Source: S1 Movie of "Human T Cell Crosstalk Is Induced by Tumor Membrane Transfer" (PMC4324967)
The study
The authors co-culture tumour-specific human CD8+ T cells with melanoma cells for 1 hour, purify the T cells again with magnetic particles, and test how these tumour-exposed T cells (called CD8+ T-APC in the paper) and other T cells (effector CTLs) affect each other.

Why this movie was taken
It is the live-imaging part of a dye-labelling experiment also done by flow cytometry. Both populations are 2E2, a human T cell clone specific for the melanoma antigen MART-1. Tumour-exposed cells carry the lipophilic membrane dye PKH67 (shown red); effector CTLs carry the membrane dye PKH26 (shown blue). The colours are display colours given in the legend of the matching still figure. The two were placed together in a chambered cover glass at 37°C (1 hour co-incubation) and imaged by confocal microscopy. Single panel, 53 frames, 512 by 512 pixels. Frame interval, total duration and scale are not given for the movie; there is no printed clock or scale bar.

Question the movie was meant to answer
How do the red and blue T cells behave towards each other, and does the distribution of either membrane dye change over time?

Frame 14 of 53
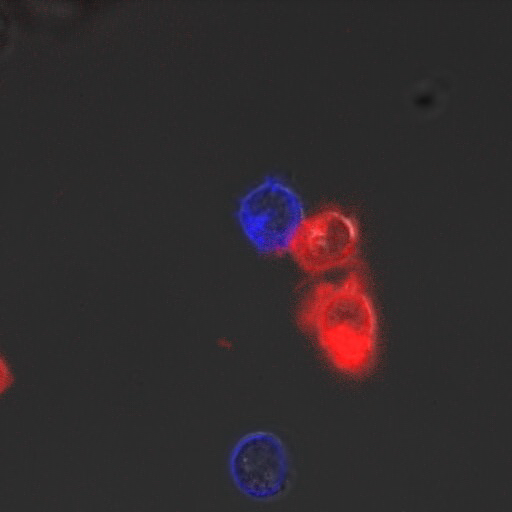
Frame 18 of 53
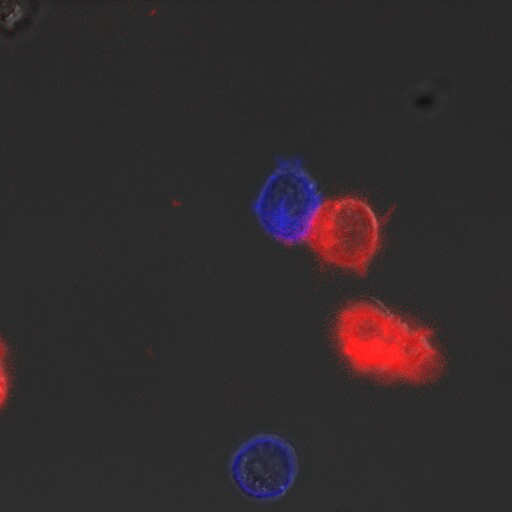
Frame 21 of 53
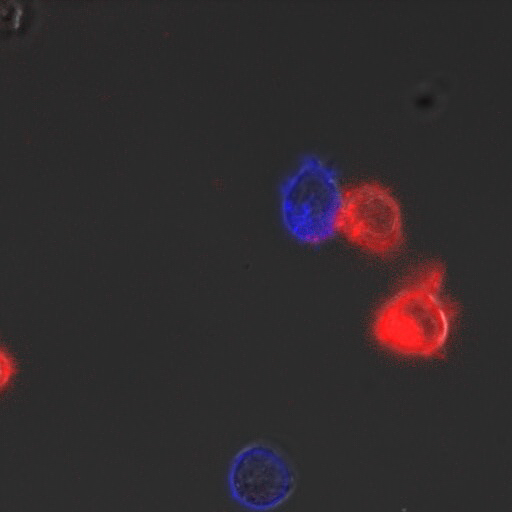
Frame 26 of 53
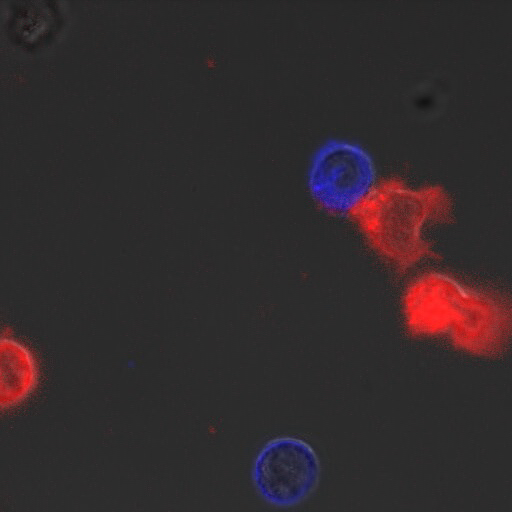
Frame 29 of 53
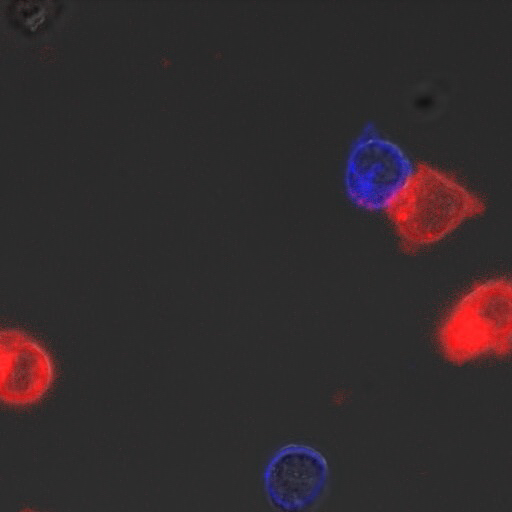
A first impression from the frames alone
The bound effector acquires PKH67 membrane material that travels away from the contact and persists. Seen: the effector has almost no PKH67 away from the contact in early frames. A patch then appears under its edge near the contact by about frame 14, separates from the contact by frame 21, spreads along the edge by frames 24-27 and remains as outer-edge spots to frame 53. The free effector shows no clear spots. Known: T cells can strip membrane from cells they touch (trogocytosis). Inferred: tumour-exposed sister T cells can donate membrane to an effector, and cortical flow or cell rotation carries it outward. The background does not say where on the effector such material would go. A thin out-of-plane partner process is not fully excluded, and this is one conjugate.

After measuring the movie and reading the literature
Killer T cell picks up neighbour's membrane spots
In the one pair filmed, a human killer T cell stuck to a tumour-exposed sister T cell gains spots of the sister's dyed membrane on its edge away from the contact, which is what the paper itself shows in its Figure 4C.

Killer T cells can tear membrane off cells they touch. This study asks whether a T cell that has met a tumour can pass membrane on to a sister T cell. In this movie one blue effector stays attached to one red tumour-exposed partner, so everything below rests on one pair.

Three tests that the claim needs cannot be run here: 3D imaging to exclude thin tethers, a dye swap, and imaging beside a donor that never met tumour.

The red material on the effector is real. With the grey image subtracted, one flank of the effector's rim rises from 3.6-4.9 units in frames 1-5 to about 18-23 in frames 18-35, and stays at 13-21 to frame 51. The mirror flank stays at 1-3 units in frames 10-33. The unbound effector stays dark for 53 frames, as does a second one that is in view only for frames 1-9. The red flank was already strongly blue before any red came, so dye bleed-through does not explain it.

The first reader's timing does not hold. From frame 8 to 23 the red is always joined to the partner (0 of 16 frames with a separate spot), so it may still be a partner process. Separate spots appear in 6 of 8 frames at 24-31 and 18 of 20 at 32-51; the mirror flank shows one in 1 of 51 frames. Some separations need a higher threshold.

The outward shift is not a smooth glide. The leading edge jumps from 81 to 114 degrees at frame 24 and falls back at frames 28 and 40. In frames 28-51 the spots turn together with the effector's blue pole and with the partner (rho 0.80 and 0.86), as rolling of the pair would give; in frames 8-27 they do not follow the blue pole (rho -0.13). The cause is untested, and cortical flow is not shown.

Transfer of donor membrane is the best explanation, about 85% likely for this pair.

The paper reports it. The text cites this movie, says the fragments look detached at 5 minutes and describes three spots distal to the synapse. Fig 4C shows stills of the same pair with arrows on the spots. Flow cytometry in Fig 4A,B adds the donor control. Fig 5 and S1 and S2 Figs concern other tests. What is added here is measurement only, on a sound and already published result.

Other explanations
1) Thin partner process along or under the effector: fits frames 8-23, where the red is always joined to the partner (0 of 16 frames separate). Against it later: 24 of 28 frames have separate spots with dips; out-of-plane tethers are not excluded. About 10% as the full account. 2) Haze, bleed-through of PKH26 or display scaling: the mirror rim and unbound cells are dark. Against my reading, red and blue pixel values on the rim do correlate weakly (r about 0.3) and the red flank is bluer (about 80 against 50); but the blue flank was already as bright in frames 3-5 (79-89) with no red, so bleed-through does not explain it. About 2%. 3) Floating red specks that stick: specks do drift through the field, but the red starts at the partner's edge and unbound cells collect none. About 3%. 4) Rolling of the pair instead of cortical flow (a rival to the transport idea only): in frames 28-51 the red pole turns with the effector's blue pole (rho 0.80) and also with the partner (rho 0.86), a check, so the spots keep a nearly fixed angle to both and little movement relative to the cell is left. In frames 8-27 the red pole does not follow the blue pole (rho -0.13), so rolling does not explain the early spread. Neither flow nor rolling is established as the whole cause.

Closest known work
PMC4324967 (source, opened): the same pair and the same spots, named secondary trogocytosis; only my measurements are added, no new result. PMC8151334 (review, opened in passages): CTLs that acquire tumour antigen can be killed by sister CTLs; no spot tracking in the passages read. PMC2806835 (opened in passages): its discussion cites captured TL molecules staying in organised patches with limited diffusion; different cells and molecule. PMC3022012 (search abstract only, not opened): puncta transferred to macrophages soon after contact; antibody driven.

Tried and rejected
Haze, bleed-through and scaling: rejected by mirror rim and unbound cells, despite a weak red-blue correlation of about 0.3. Repeated or spliced frames: none. 'Separates by frame 21': rejected (0 of 16 frames at 8-23). Smooth outward travel: rejected as stated, since the leading edge jumps at frame 24 and falls back at frames 28 and 40. Spots following the blue pole throughout: not so in frames 8-27 (rho -0.13). Single spots were not linked from frame to frame, so no spot speed is claimed. Literature searches gave nothing closer than the source.

